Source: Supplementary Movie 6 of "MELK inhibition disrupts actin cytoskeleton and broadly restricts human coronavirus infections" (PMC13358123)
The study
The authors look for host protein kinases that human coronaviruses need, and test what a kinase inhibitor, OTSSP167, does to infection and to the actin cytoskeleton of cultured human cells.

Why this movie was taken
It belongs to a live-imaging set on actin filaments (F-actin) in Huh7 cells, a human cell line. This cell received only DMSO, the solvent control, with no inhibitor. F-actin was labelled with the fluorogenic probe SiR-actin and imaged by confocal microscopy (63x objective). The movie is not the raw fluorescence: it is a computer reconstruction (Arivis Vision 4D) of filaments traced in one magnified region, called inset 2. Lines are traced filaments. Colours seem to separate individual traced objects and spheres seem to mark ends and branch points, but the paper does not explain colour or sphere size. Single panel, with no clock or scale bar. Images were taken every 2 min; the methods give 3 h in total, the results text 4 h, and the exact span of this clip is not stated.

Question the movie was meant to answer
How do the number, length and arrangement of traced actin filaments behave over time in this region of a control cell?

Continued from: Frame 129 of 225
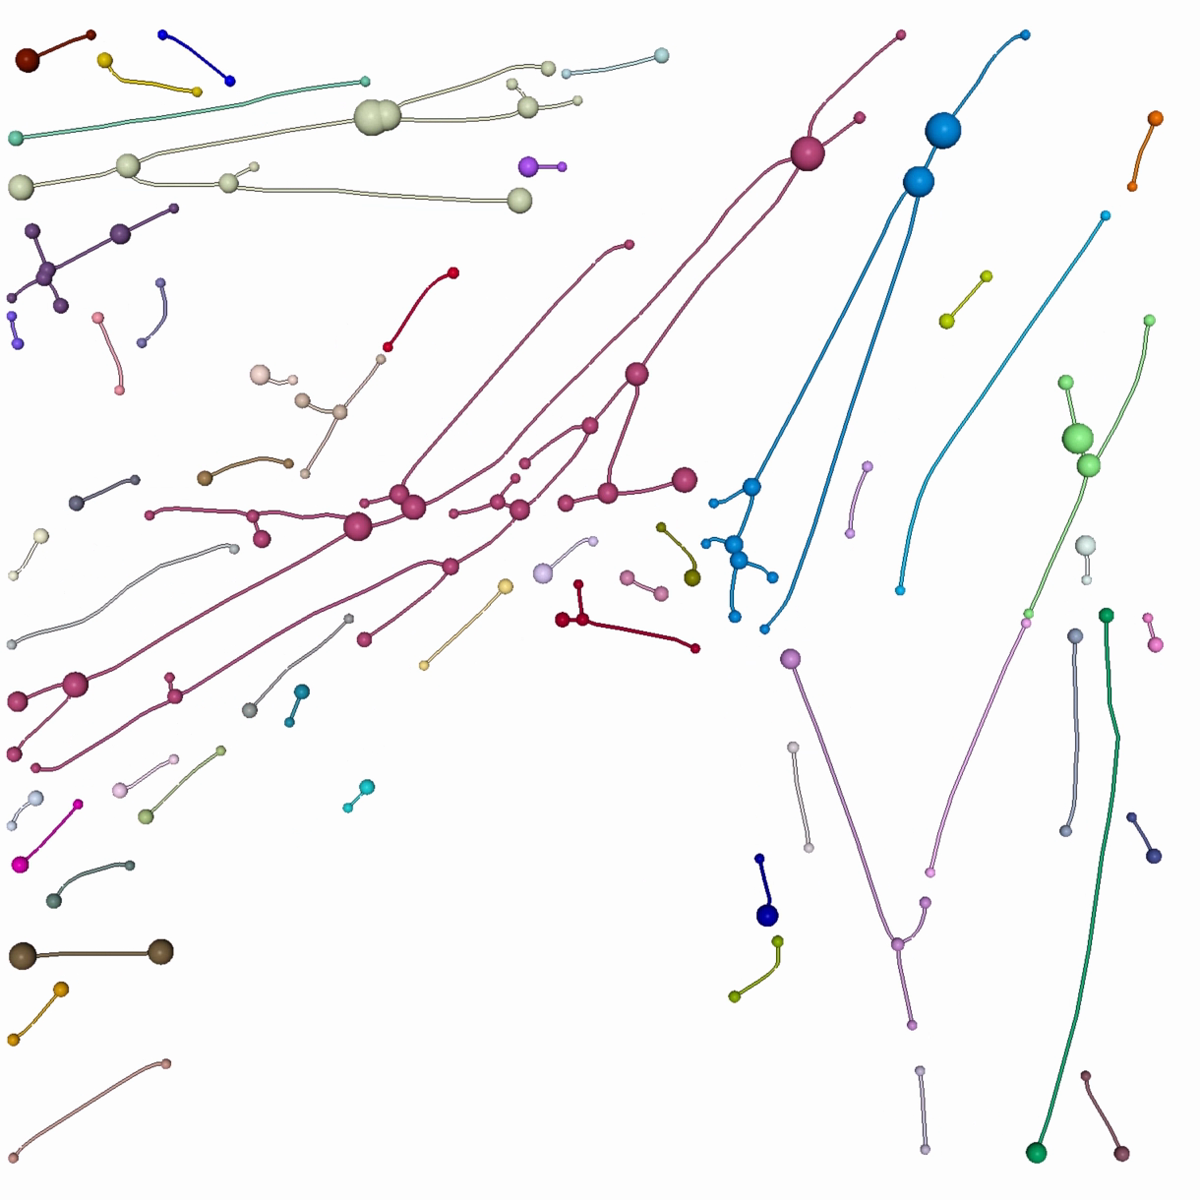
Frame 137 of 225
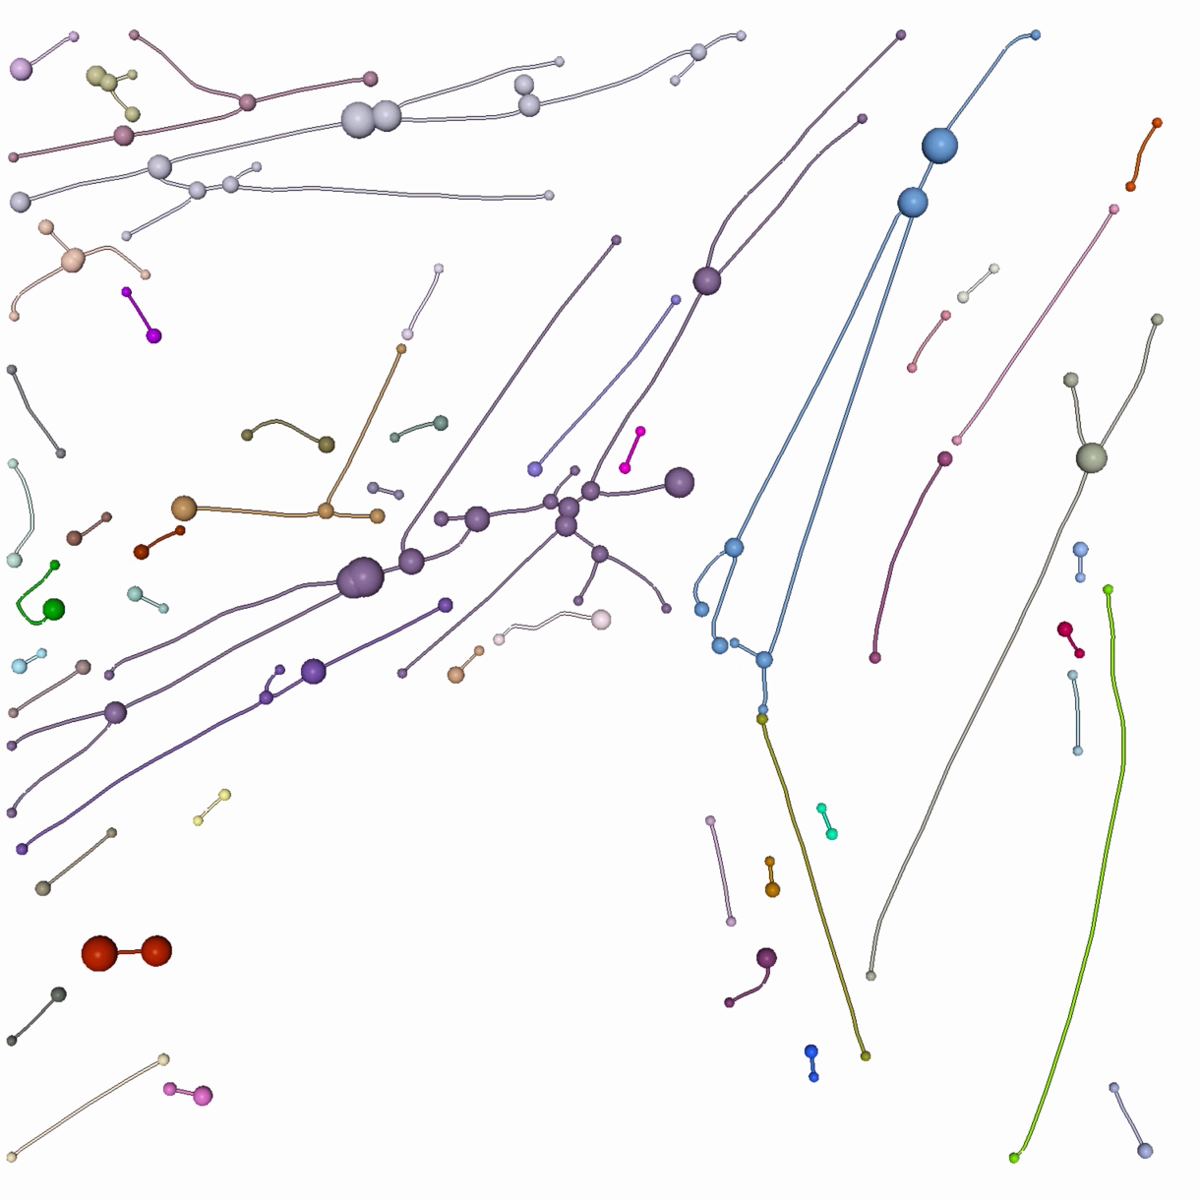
The control cell draws the oblique group's contact zone inward as a unit. Its lower bundles move progressively away from the nearly stationary upper bundles, together with the transverse band that joins them to the fork; the band advances about 2.5 µm in 8 min. Neighbouring cells hardly shift, so stage drift cannot explain this. Inward flow of a contractile band, which pulls and bends the fibres attached to it, fits best, with myosin II the likely but unlabelled motor.

During the shift, the parallel strand assembled earlier extends toward the group and joins it side to side, as crosslinking would allow, while its far end later shortens. Farther up, two neighbouring bundles meet at a new lower junction that persists; their upper junction is lost only at the end, and one strand breaks apart. The lower parallel bundle also separates late.

The outer steep bundle regains continuity, then extends lower. The fork's old arm below the band reconnects once and separates again. The traced link from fork to oblique group is brief, but the band is continuous in fluorescence, so the tracing rather than the contact is lost. Objects stay in the high forties despite this rewiring.

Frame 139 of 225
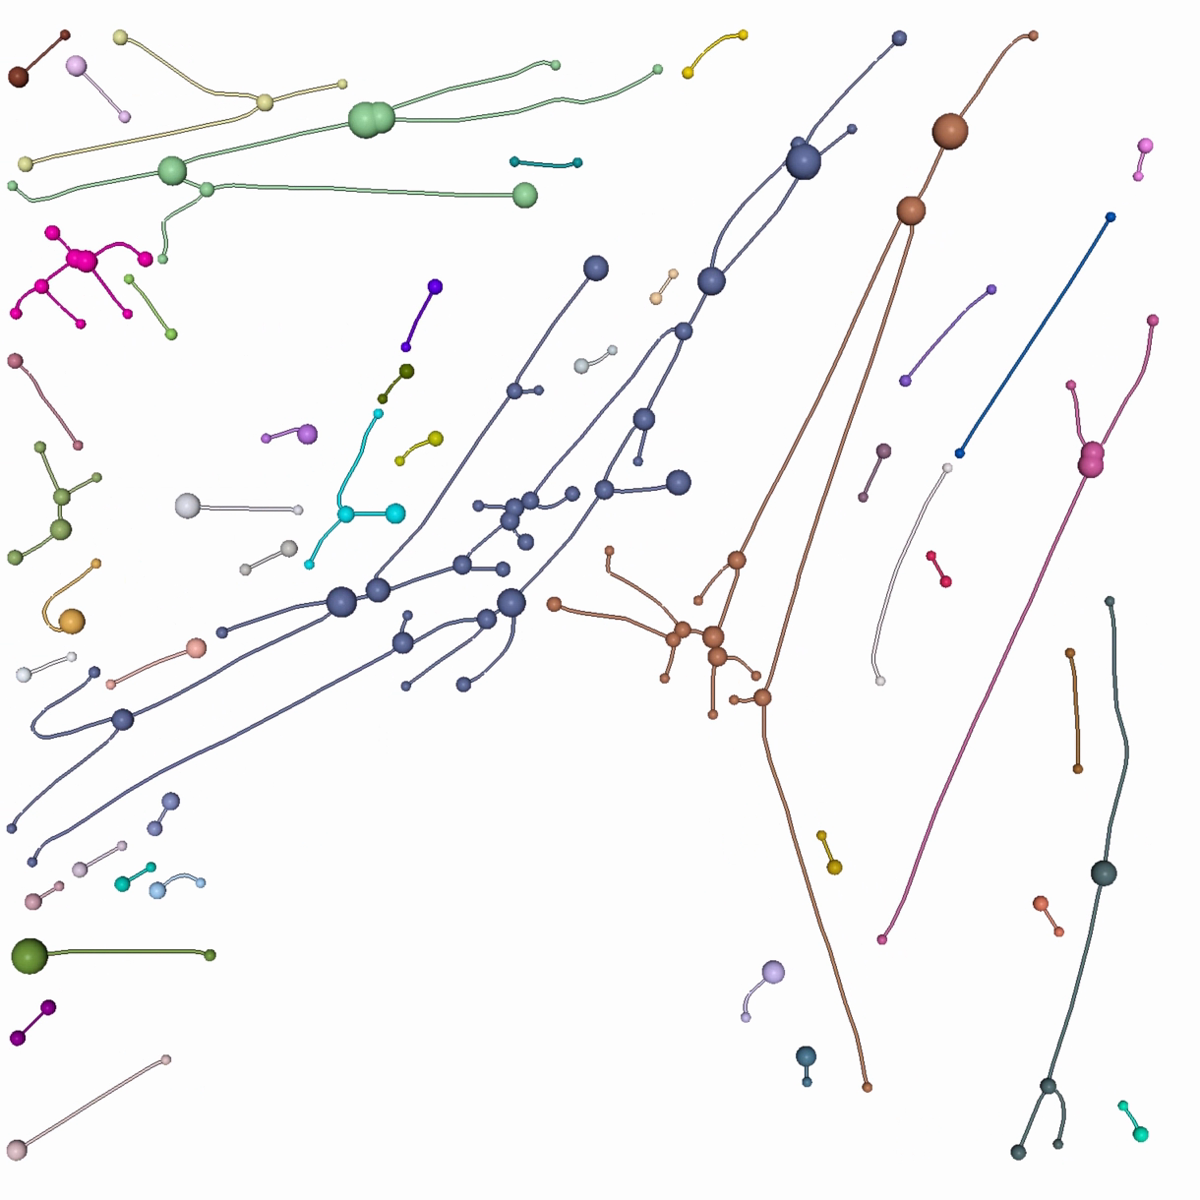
The control cell's long bundles barely move, yet their traces become more connected within a single 2 min imaging interval. The lower parallel strand, which had just separated, rejoins the oblique network, now through the bundle that descends from its central junction. An isolated neighbour joins the stem of the two-armed bundle above. That bundle's arms now enclose a loop, but the loop lies within one thick, bright bundle end, so it may be two tracings of a single bundle. Because these bundles already lay side by side, small movements plus crosslinking could connect them; faint actin crossing the tracing threshold would look the same.

Nearer the steep group, the fork's two arms, now long converging bundles, regain their end-to-end link to the strand below. A branched cluster beside their base reaches into the gap toward the oblique network. This cluster traces part of the transverse band, which fluorescence shows already spanning the whole gap, so existing actin has been detected rather than newly assembled. Objects fall slightly, to the mid-forties, as merging outweighs fragmentation elsewhere, not because actin is lost.

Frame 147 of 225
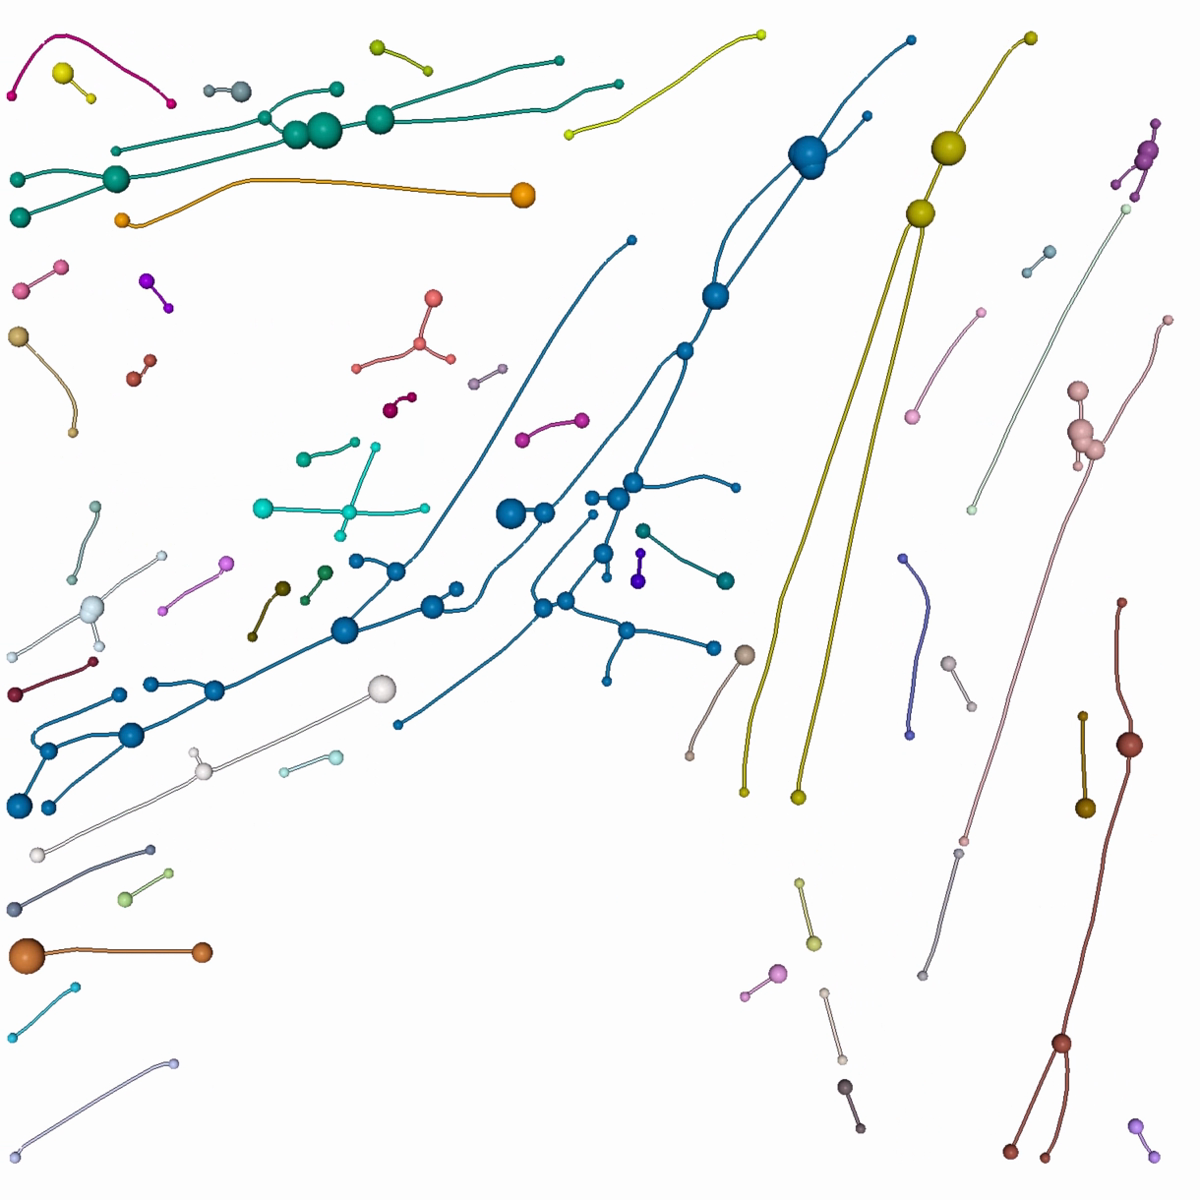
The control cell swings its two long converging bundles away from the oblique group. Their lower parts move outward by about 1 µm while their upper junction and the neighbouring cell's bundles barely move, so stage drift cannot explain it. Over the same minutes the transverse band that had bent them inward fades on their side in fluorescence, so the bundles may straighten because that pull weakens. Band disassembly or loss of its attachment could do this; the frames do not say which.

Their link to the strand below is lost early. That strand's upper end retreats, then it breaks into short pieces on the same line, and its fluorescence fades along the whole course. This favours disassembly or thinning in place over a single cut, perhaps with cofilin severing, though loss of focus is possible. The branched cluster at their base also detaches, and actin there later joins the oblique network. The lower parallel strand separates early and stays apart, so the rejoining I described last time was brief.

The outer steep bundle breaks at different positions along an otherwise continuous course, pointing to detection gaps rather than one severing site. Objects return to nearly fifty, largely through fragmentation, so this is not evidence of new assembly.

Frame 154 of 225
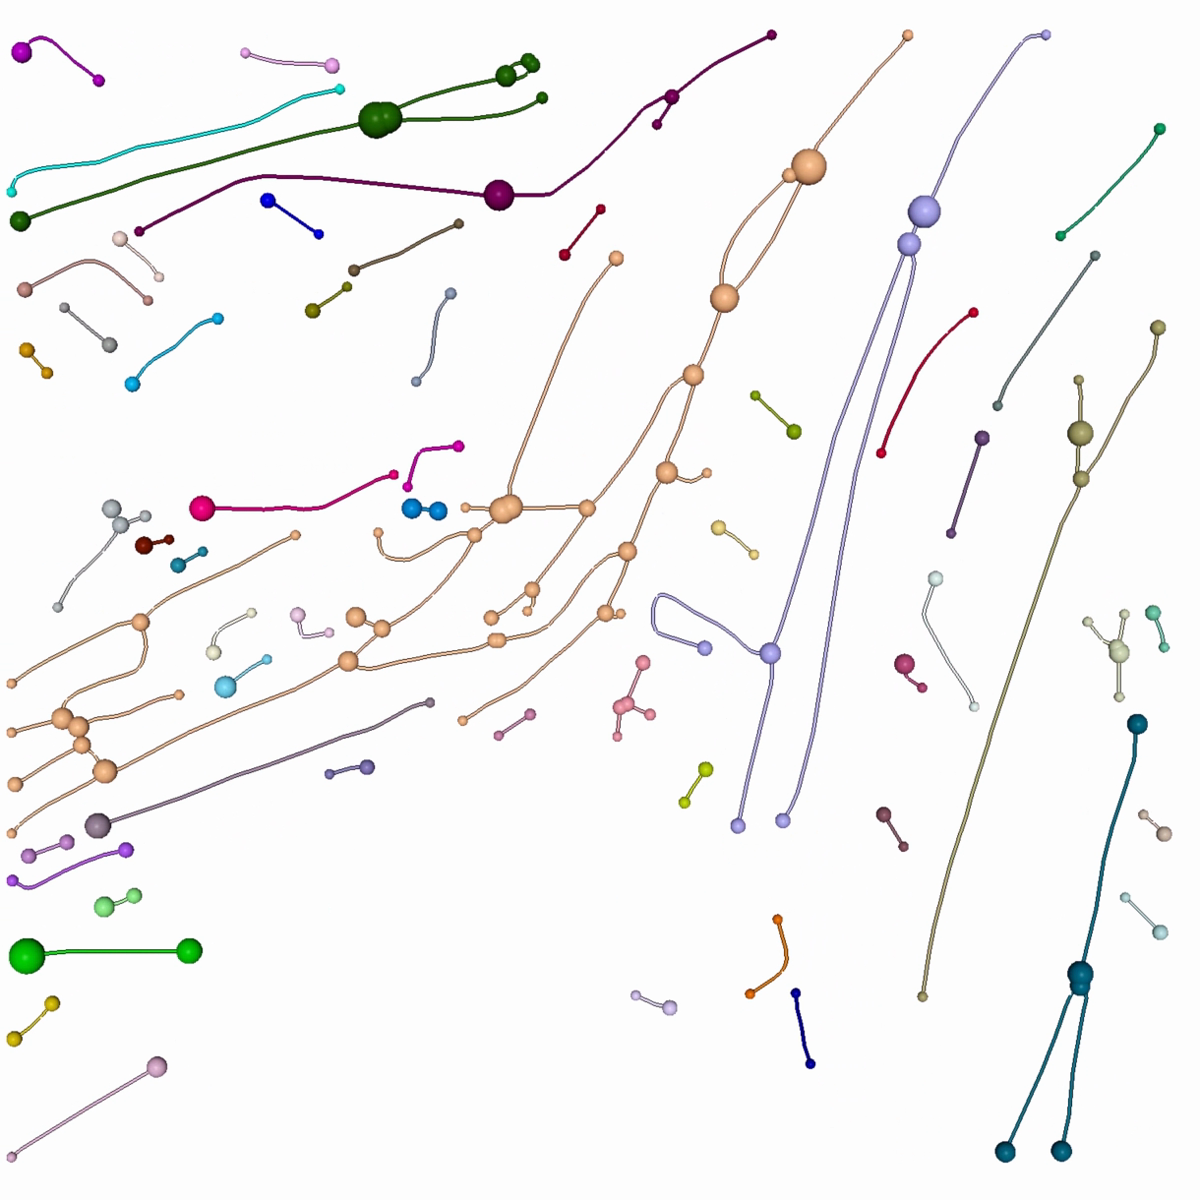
The control cell links neighbouring bundles sideways while its framework stays in place. A short cross-shaped cluster beside the oblique network becomes a side arm of its long bundle, then mostly detaches. A spur on the opposite side lengthens until it bridges to the next bundle. Fluorescence shows a ladder of fine fibres between the long bundles, so such bridges probably exist; their turnover in the traces over a few time points suits dim actin near the tracing threshold.

At the converging bundles, whose outward swing has largely stopped, the branched cluster sends out an arm that makes contact, then loses the cluster, leaving a curved arm on the bundle. This arm lies on the remnant of the transverse band, which still reaches the bundles in fluorescence but is fainter than before, so a fading real connection is likelier than a brief overlap.

At the top of the region, short pieces appear in a gap before two long bundles join end to end. One ends at an adhesion-like tip of the neighbouring cell and the other belongs to this cell, so the trace probably bridges two bundles lying close at the cell contact. The outer steep bundle rejoins, breaks and rejoins along the same course, strengthening the case for detection gaps. Objects rise to the mid-fifties, mostly short segments.

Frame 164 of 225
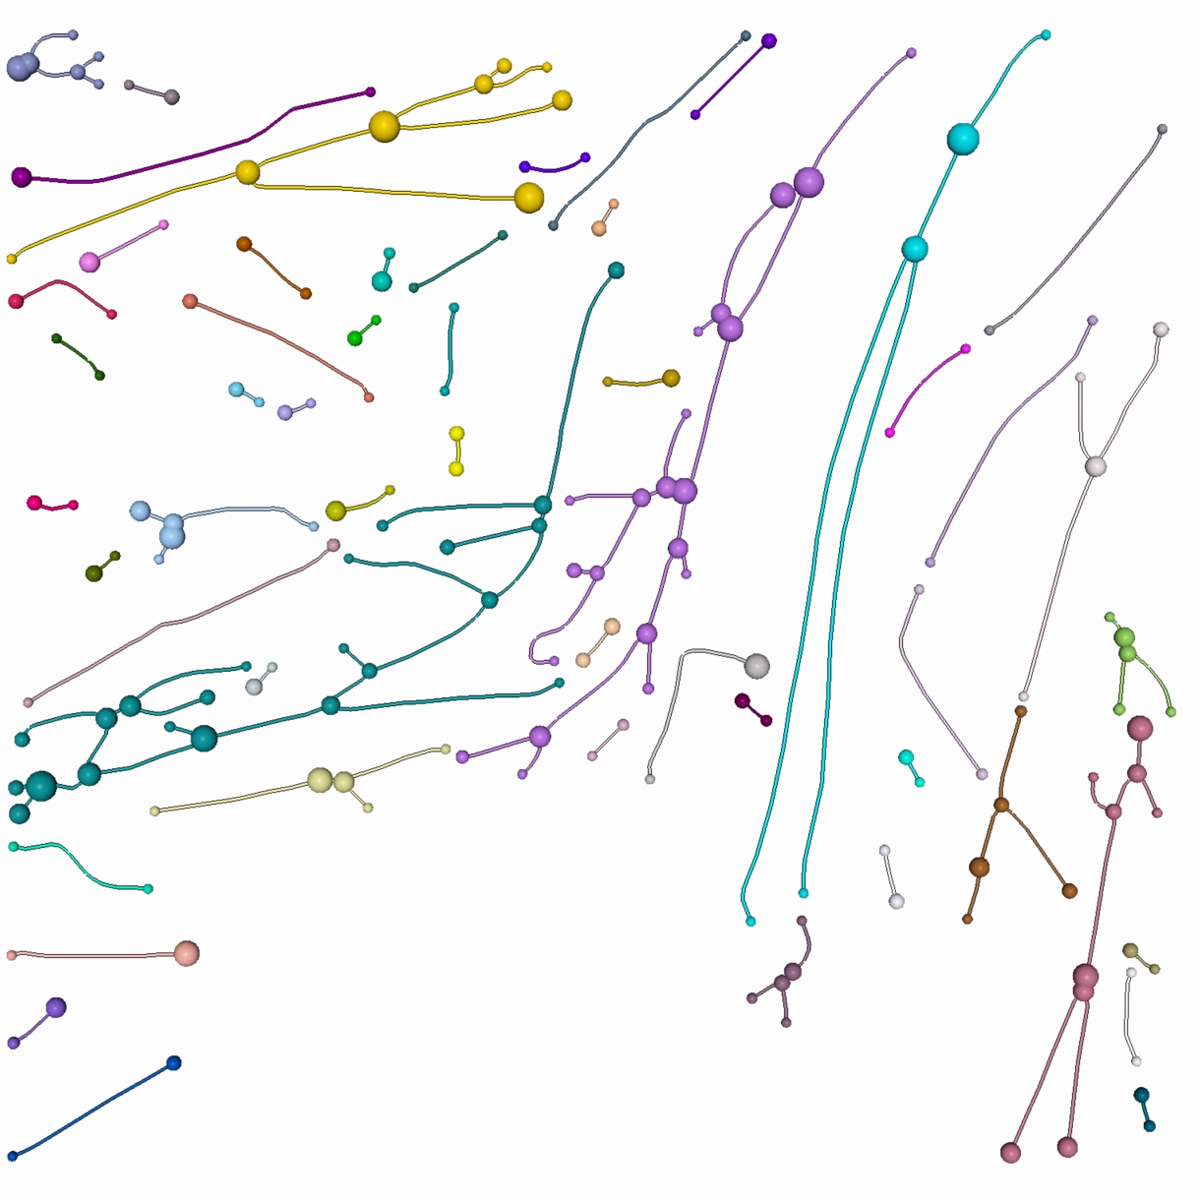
The control cell lays a thin bundle across its outer steep bundle while the latter loses its lower end. A segment beside the steep bundle extends along one line until the two form an X, whose crossing slips only slightly toward the base. Four arms on two straight courses suggest overlapping bundles rather than branching; the trace then splits just short of the crossing. Below it, the steep bundle's end breaks into short pieces that are not rejoined, consistent with thinning or disassembly, or signal falling below threshold.

The converging bundles lengthen unevenly at their lower ends. Their curved arm briefly bridges to the two-armed bundle of the oblique group, which I call the fork from here on, then separates as an intact segment. In fluorescence this last piece of the transverse band stays beside the fork and no longer reaches the converging bundles, so a real contact was probably lost. The traces of the fork and oblique network also separate, although a straight rod still spans them in fluorescence.

At the top, the end-to-end join noted last time fails. The neighbouring cell's long bundle instead merges at its base with the bundle beside it and stays linked, through crosslinking or because the two cross. Objects stay in the low fifties: rewiring without a clear change in number.

